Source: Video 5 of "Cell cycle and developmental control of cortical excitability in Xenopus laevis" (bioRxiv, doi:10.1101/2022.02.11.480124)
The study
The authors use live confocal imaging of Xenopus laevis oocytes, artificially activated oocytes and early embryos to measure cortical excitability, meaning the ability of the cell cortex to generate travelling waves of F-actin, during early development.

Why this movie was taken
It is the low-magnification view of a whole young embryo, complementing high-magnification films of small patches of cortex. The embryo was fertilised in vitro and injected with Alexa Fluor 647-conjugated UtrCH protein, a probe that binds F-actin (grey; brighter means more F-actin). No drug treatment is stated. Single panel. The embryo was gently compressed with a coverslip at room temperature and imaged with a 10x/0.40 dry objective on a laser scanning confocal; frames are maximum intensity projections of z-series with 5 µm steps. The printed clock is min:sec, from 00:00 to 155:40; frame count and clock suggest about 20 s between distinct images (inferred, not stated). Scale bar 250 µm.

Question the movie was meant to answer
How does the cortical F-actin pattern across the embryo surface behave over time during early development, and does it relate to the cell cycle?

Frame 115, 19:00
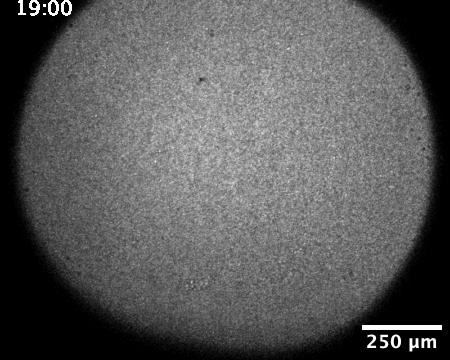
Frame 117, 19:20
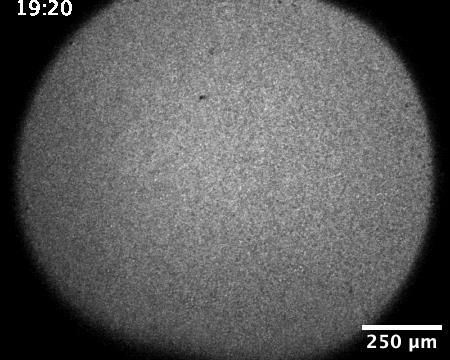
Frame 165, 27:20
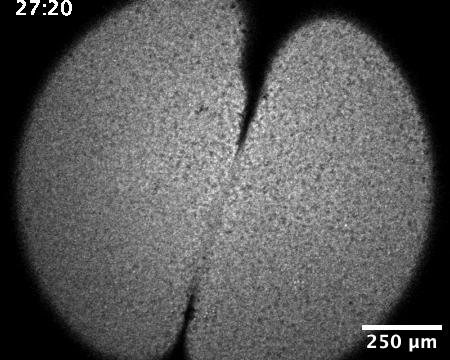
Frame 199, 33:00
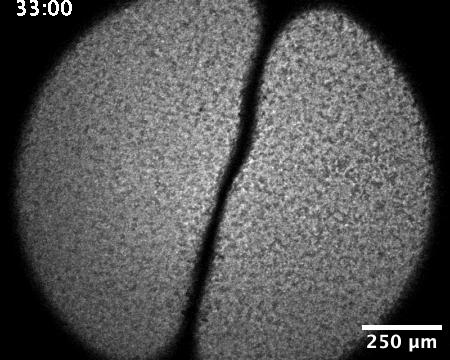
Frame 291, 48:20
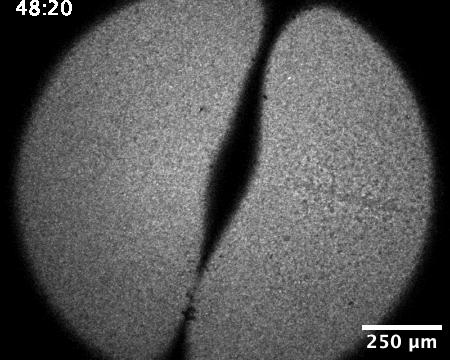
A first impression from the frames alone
Blastomere timing order is already present as a gradient in the undivided egg. Seen: the 07:00-10:00 F-actin burst starts on the upper-right side of the egg and reaches the far side about 2 min later. The daughter inheriting the early side peaks first (35:20), and its second furrow leads by about 2 min. At four cells, the cell from the earliest corner is among the first to furrow, and the cell from the opposite corner recovers and furrows last (80:00-82:40). Known: cells in a cleaving embryo can be slightly asynchronous. Inference: cleavage may partition a cytoplasmic phase gradient (perhaps set by sperm entry, centrosome position or yolk) instead of creating the offset. The notes record the lags but do not connect the egg's gradient to the later ranking.

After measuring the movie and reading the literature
Egg timing slope matches two-cell lag, then fades
In one frog embryo, the half of the undivided egg that reached the mitotic actin change first became the earlier of the first two cells, by about the same 1-2 minutes, but the order had faded two divisions later and a corner that was among the earliest in the egg had become the slowest.

The test this claim needs, many embryos with furrows at different angles to the egg's gradient, cannot be run here: there is one embryo and one egg-to-two-cell comparison. The tests that could be run gave a mixed answer.

As the frog egg enters mitosis its cortical actin waves coarsen, then collapse into a fine, flat texture. I timed that collapse across the movie. The egg does have a gradient: the coarse phase peaks first along the right side and 1.0-1.3 min later on the left, and the collapse is about 1.5 min later. The first furrow runs roughly across this slope. The right cell then leads by 1.3 min at peak and 1.9 min at half-decay (1 of 1 pair), and its furrow leads by about 2 min.

After that the claim weakens. At four cells, three are nearly tied and only the lower-left is late; the lower-right, not the upper-right, furrows first. In the next cycle the upper-right cell is last, and one cycle later it trails by 5-6 min. Egg order correlates with eight daughter footprints at 0.90, 0.71, -0.02 and -0.40 over four cycles by half-decay, and less well, 0.50, 0.44, -0.39 and -0.32, by peak. Mother-phase differences predict daughter order in 5 of 7 contrasts, no better than chance could give. Map similarity beats rotated maps only narrowly for cycles 1-2 and 2-3, and not for 1-3 or 3-4.

The other undivided embryo measured (Video 8, nocodazole) also has a timing wave, but it is centre-out and repeats for three cycles (correlations 0.90-0.97; about 75-95 µm/min), near the 60 µm/min of fronts in extract. Our egg's sweep is faster, about 350-440 µm/min (scale-bar estimate). A phase wave fits, as suggested for the first mitosis in extract; so does an internal front meeting the surface obliquely. Neither was tested. Within-cell early foci at the two- and four-cell stages fit nuclei as pacemakers, but nuclei are not visible.

The later reversal argues against a simple microscope-axis artefact, but a fixed positional cause masked later by cell size remains possible. Cell-autonomous clocks are already the accepted account of Xenopus division waves. The source paper's Figure 3A samples one box in one cell and reports none of this. What is left as new is only the match between one egg's gradient and its first blastomere lag. Inheritance predicts that across embryos the lag scales with the gradient's component across the furrow.

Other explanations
1. Coincidence: with one furrow and one axis the sign matches half the time by chance; similar size makes this less likely but does not exclude it. 0.22.
2. A persistent positional or external cause (tilt, yolk, compression, chamber temperature) acting anew each cycle. For: same image axis for three cycles, one embryo, no rotation. Against: fitted early direction goes -10, 5, 42, -128 degrees (peak) and R-L reverses in cycles 4-5; a fixed cause later masked by cell size is still possible. 0.22.
3. Imaging artefact. For: lower-left is dim and near the edge, and edge patches inflated BL half-decay (16.3, falling to 14.3 min with a brightness mask). Against: the gradient remains in bright central cortex, in peak time and by eye; the 32 px field move at 19:00-20:00 was in y, nearly perpendicular to the gradient. 0.04.
4. Each blastomere's own nucleus sets timing: explains within-cell foci, but not alone the two-cell lag; it can coexist with the best explanation.

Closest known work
Nearest opened: PMC10978805 (review; passages read). It says Xenopus division waves come from cell-autonomous clocks ticking at different rates without cell-cell communication, citing Anderson et al. 2017. Same: clock differences carried through cleavage. Differs: imposed temperature gradient and animal-vegetal order. Left as new: a gradient already measured before the first furrow, matching the first two-cell lag. Anderson 2017 itself was not read (a guessed id failed), so it could contain more.
PMC3136431 (passages read), model: the fertilisation calcium wave starts cycling across the egg. Differs: simulation, no blastomere order.
PMC7755385 (passages read), extract: nuclei as pacemakers; first mitosis nearly concerted, most likely a phase wave. PMC7314552 (passages read): nuclei set wave origin. PMC11237086 (passages read): 60 µm/min fronts. All extract, no cleavage.
Abstract only: PMC5636809 (starfish Cdk1 gradient); PMC3131289 (medaka asynchrony).

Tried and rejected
Strong form (egg order predicts the later ranking): rejected; rho about zero or negative by cycle 4.
'Earliest corner furrows among the first': weak; BR is first, TR ties with TL.
Inheritance at every division: not supported; 5 of 7 contrasts at half-decay.
Map similarity as proof: weak; only cycles 1-2 and 2-3 beat rotated maps, both narrowly.
First BL egg value of 16-17 min: dropped as an edge artefact after brightness masking.
Point origin inside the view: a radial fit is no better than a plane, with its origin at the right of the field.

